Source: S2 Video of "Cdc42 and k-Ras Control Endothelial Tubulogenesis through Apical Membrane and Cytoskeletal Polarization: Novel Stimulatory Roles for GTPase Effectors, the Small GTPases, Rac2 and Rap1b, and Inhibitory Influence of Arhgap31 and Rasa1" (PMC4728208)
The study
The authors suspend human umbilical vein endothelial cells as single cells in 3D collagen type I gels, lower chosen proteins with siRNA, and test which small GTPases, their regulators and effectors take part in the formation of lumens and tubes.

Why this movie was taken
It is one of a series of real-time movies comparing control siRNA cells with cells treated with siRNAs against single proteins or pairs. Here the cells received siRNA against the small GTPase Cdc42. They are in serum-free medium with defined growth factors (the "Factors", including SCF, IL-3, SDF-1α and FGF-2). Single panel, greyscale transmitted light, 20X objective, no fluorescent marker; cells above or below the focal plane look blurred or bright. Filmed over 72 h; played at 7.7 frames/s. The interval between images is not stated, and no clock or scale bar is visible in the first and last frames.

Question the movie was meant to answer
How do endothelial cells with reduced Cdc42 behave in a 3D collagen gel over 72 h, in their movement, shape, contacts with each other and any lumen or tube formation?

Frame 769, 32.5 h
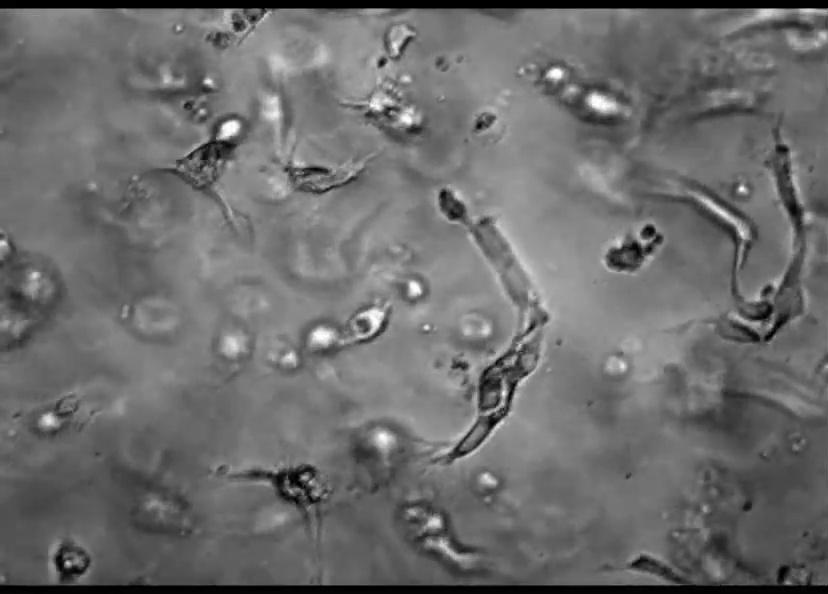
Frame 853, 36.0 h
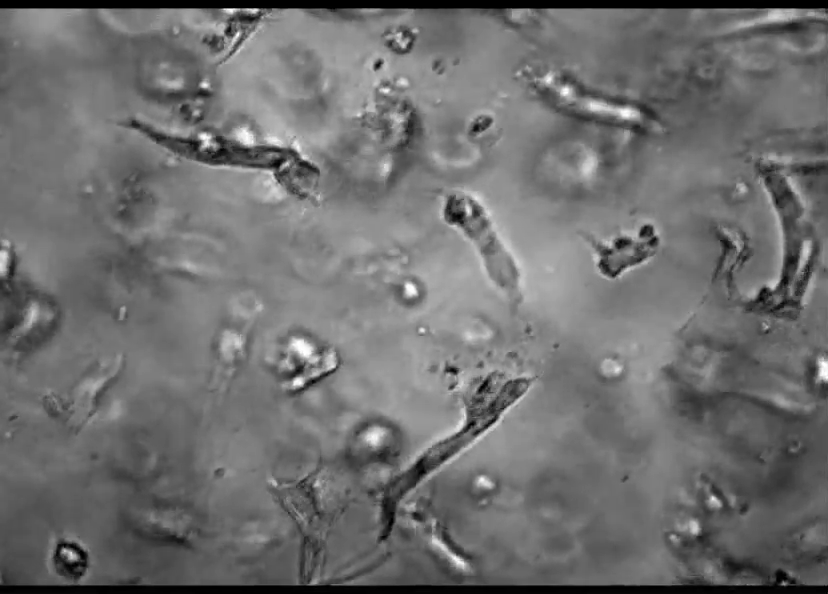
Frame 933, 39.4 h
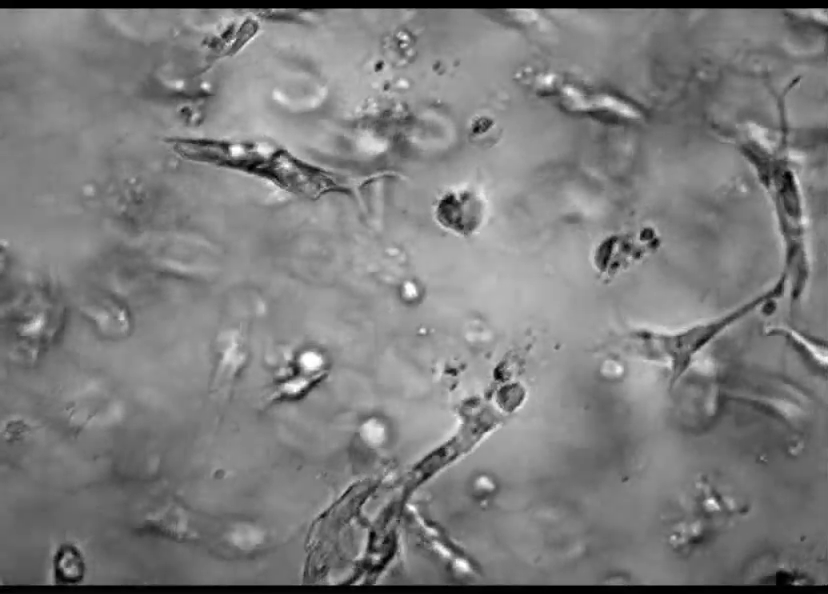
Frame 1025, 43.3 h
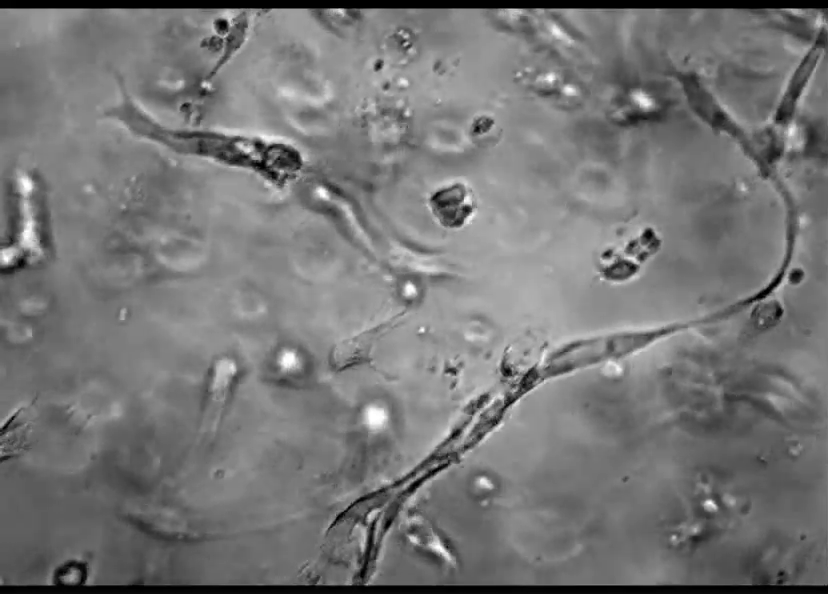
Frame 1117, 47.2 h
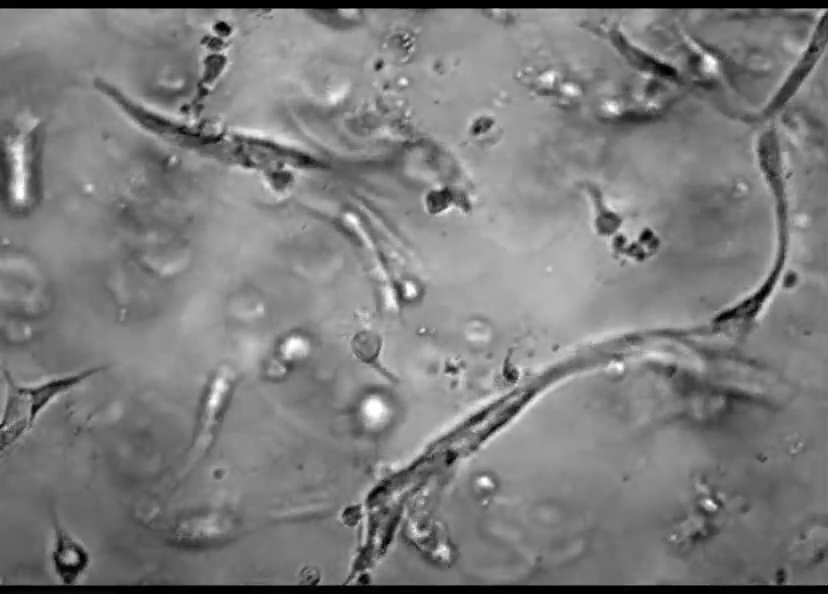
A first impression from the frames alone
Clear spaces open and close repeatedly at the same nodes. Seen: the base region of the U shows a ring at about 28.3-29.2 h and a clear loop at about 34.4-35.9 h. The lower cord or its junction shows spaces at about 48.6-52.6, 57.8-58.2, 64.4-66.5 and 67.5-68.3 h, and compartments at 72 h. Each was judged alone in the notes; together they look like repeated attempts at favoured sites. Inference: Cdc42 loss may impair stabilisation or growth of a lumen more than the first opening, since GTP-bound Cdc42 is known to support polarity complexes and membrane delivery. Slots of collagen between two strands would also recur where cells meet.

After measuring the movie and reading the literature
Brief clear pockets recur, also in control cells
In one movie of blood-vessel cells lacking Cdc42, small clear pockets open and close repeatedly at one junction of a cell cord, but pockets with similar lifetimes also recur in both control movies measured, and the paper already says these cells try and fail to keep lumens open.

What cannot be settled comes first: nothing in this movie tells a fluid lumen from a cell-free matrix tunnel or intact gel, there is one field per condition, and my chance model does not hold the cord's own shape fixed. Cause is therefore untested.

Endothelial cells in collagen assemble into cords and open lumens. The first reader saw clear spaces opening and closing at the same places after Cdc42 knockdown and proposed that Cdc42 loss harms stabilisation more than opening.

One of the two named sites holds up. In the lower cord, dark-rimmed pockets come and go between about 49 and 54 h and again between 64 and 68 h, beside fixed debris that rules out drift; seven listed events there peak at about 490-1440 px and last 0.4-2.2 h. The claimed opening near 58 h is only a small webbed triangle and was not detected. At the U base, the 28 h 'ring' holds a round grey body, though brief small bright spaces were detected nearby. The 34-36 h loop is real but moves, and begins as thin strands enclosing an angular patch of roughly gel brightness.

The proposed link to Cdc42 is not supported. Openings followed later by another within 30 px were 23 of 51 with Cdc42 siRNA (chance 0.16), 9 of 33 and 5 of 24 in the controls (chance 0.10, 0.09), 7 of 26 with Arhgap29 and 18 of 49 with Rasip1 siRNA. Median lifetimes were 0.76 h against 0.76 and 0.57 h in controls. In control S1 a cell loop around gel closes, opens, closes and opens again. Against my reading, Cdc42 knockdown has the highest raw recurrence and more openings than either control; I did not test that difference. The detector missed the control loop and open tubes, so equal pocket lifetimes do not contradict the paper's finding that controls keep tubes.

The authors already state that Cdc42-reduced cells attempt lumens that collapse, and Fig 1 shows lower vessel area at 72 h. They write similarly of Arhgap29, Rasip1 and k-Ras knockdown. In wild-type zebrafish, immature junctional rings form and collapse before stable lumens (PMC11564304). What remains new is only that pockets return to earlier sites, in 5 of 5 movies measured. I infer that cells repeatedly meet and part along lasting cords, with some short-lived lumens mixed in. Collagen reflection, an apical marker and several fields would decide.

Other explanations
These overlap and need not sum to 1.
1. Cdc42 loss spares opening but prevents stabilisation (about 25% that it contributes at the lower cord). For: the authors' reading; lower vessel area at 72 h; repeated pockets; highest raw recurrence, 23 of 51. Against: pocket lifetimes are no shorter than in 2 of 2 controls; lumen identity unmarked; 'attempt then collapse or not sustained' is also written for Arhgap29, Rasip1 and k-Ras siRNA.
2. Gel slots between strands alone (about 35% for the U-base loop, 40% for the lower cord). For: thin strands enclose an angular area of about gel grey at 808-820; one control loop shows such slots occur and recur. Against: lower-cord pockets lie inside thick dark rims and are 7-21% brighter than background, though halo could do that.
3. Re-entry of matrix tunnels cut by MT1-MMP (about 20%, untested). For: the source paper describes such tunnels. Against: nothing here can show them.
4. Focus, or cells above and below (about 15% as main cause). For: blurred strands enter the junction. Against: debris beside it stays sharp.
5. Debris, rounded cells or nuclei mimicking rings: likely for the 28.3-29.2 h ring (about 80%) and for many automatic detections (157 of 208 on static structures). Against: the main lower-cord pockets change within cords and are clear by eye.

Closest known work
Nearest: PMC4728208 (source; passages plus Fig 1 and S2 Fig opened). Same movie and same main conclusion. Left as new: only the same-site recurrence, and its presence in controls.
PMC11564304 (passages opened): zebrafish DLAV; in wild type, immature junctional rings form and collapse before stable luminal pockets. Same: transient rings at contacts in normal cells. Differs: junction markers, in vivo, Heg1/Krit1, not Cdc42.
PMC11550478 (passages opened): in rasip1 mutants part of the junctional rings collapse, with pulsatile cluster detachment. Differs: gene, system, scale.
PMC4507007 (not opened; abstract): DOCK4 Rac/Cdc42 exchange complex and lumen formation.
PMC4401649 (not opened; abstract): lumen collapse during pruning of formed vessels.
Four searches of openly licensed text.

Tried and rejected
A first detector flagged about 22% of pixels and 9,613 holes in the main movie and was dropped; an earlier script returned nothing. Thresholds 0.06-0.15 were tried on frames with spaces seen by eye: large ones were found at all, except frame 832's loop lost at 0.15 and the 72 h space lost at 0.12 and above; the triangle at 1369 was missed at 0.09 and above. An uncorrected recurrence test gave 0.70 vs 0.46 (Cdc42), 0.52 vs 0.25 (S1), 0.53 vs 0.32 (S7), with uncorrected median lifetimes 0.89 h (Cdc42), 0.63 h (S1, S14, S6) and 0.89 h (S7); static debris inflated it (one 'event' of 30 h), so it was redone. The control gel loop was not captured (no hole >3000 px): it is a visual result and a failed positive control for slots with bright walls. Brightness was abandoned as a test of gel versus lumen because of halo. A null restricted to the cord was not run.

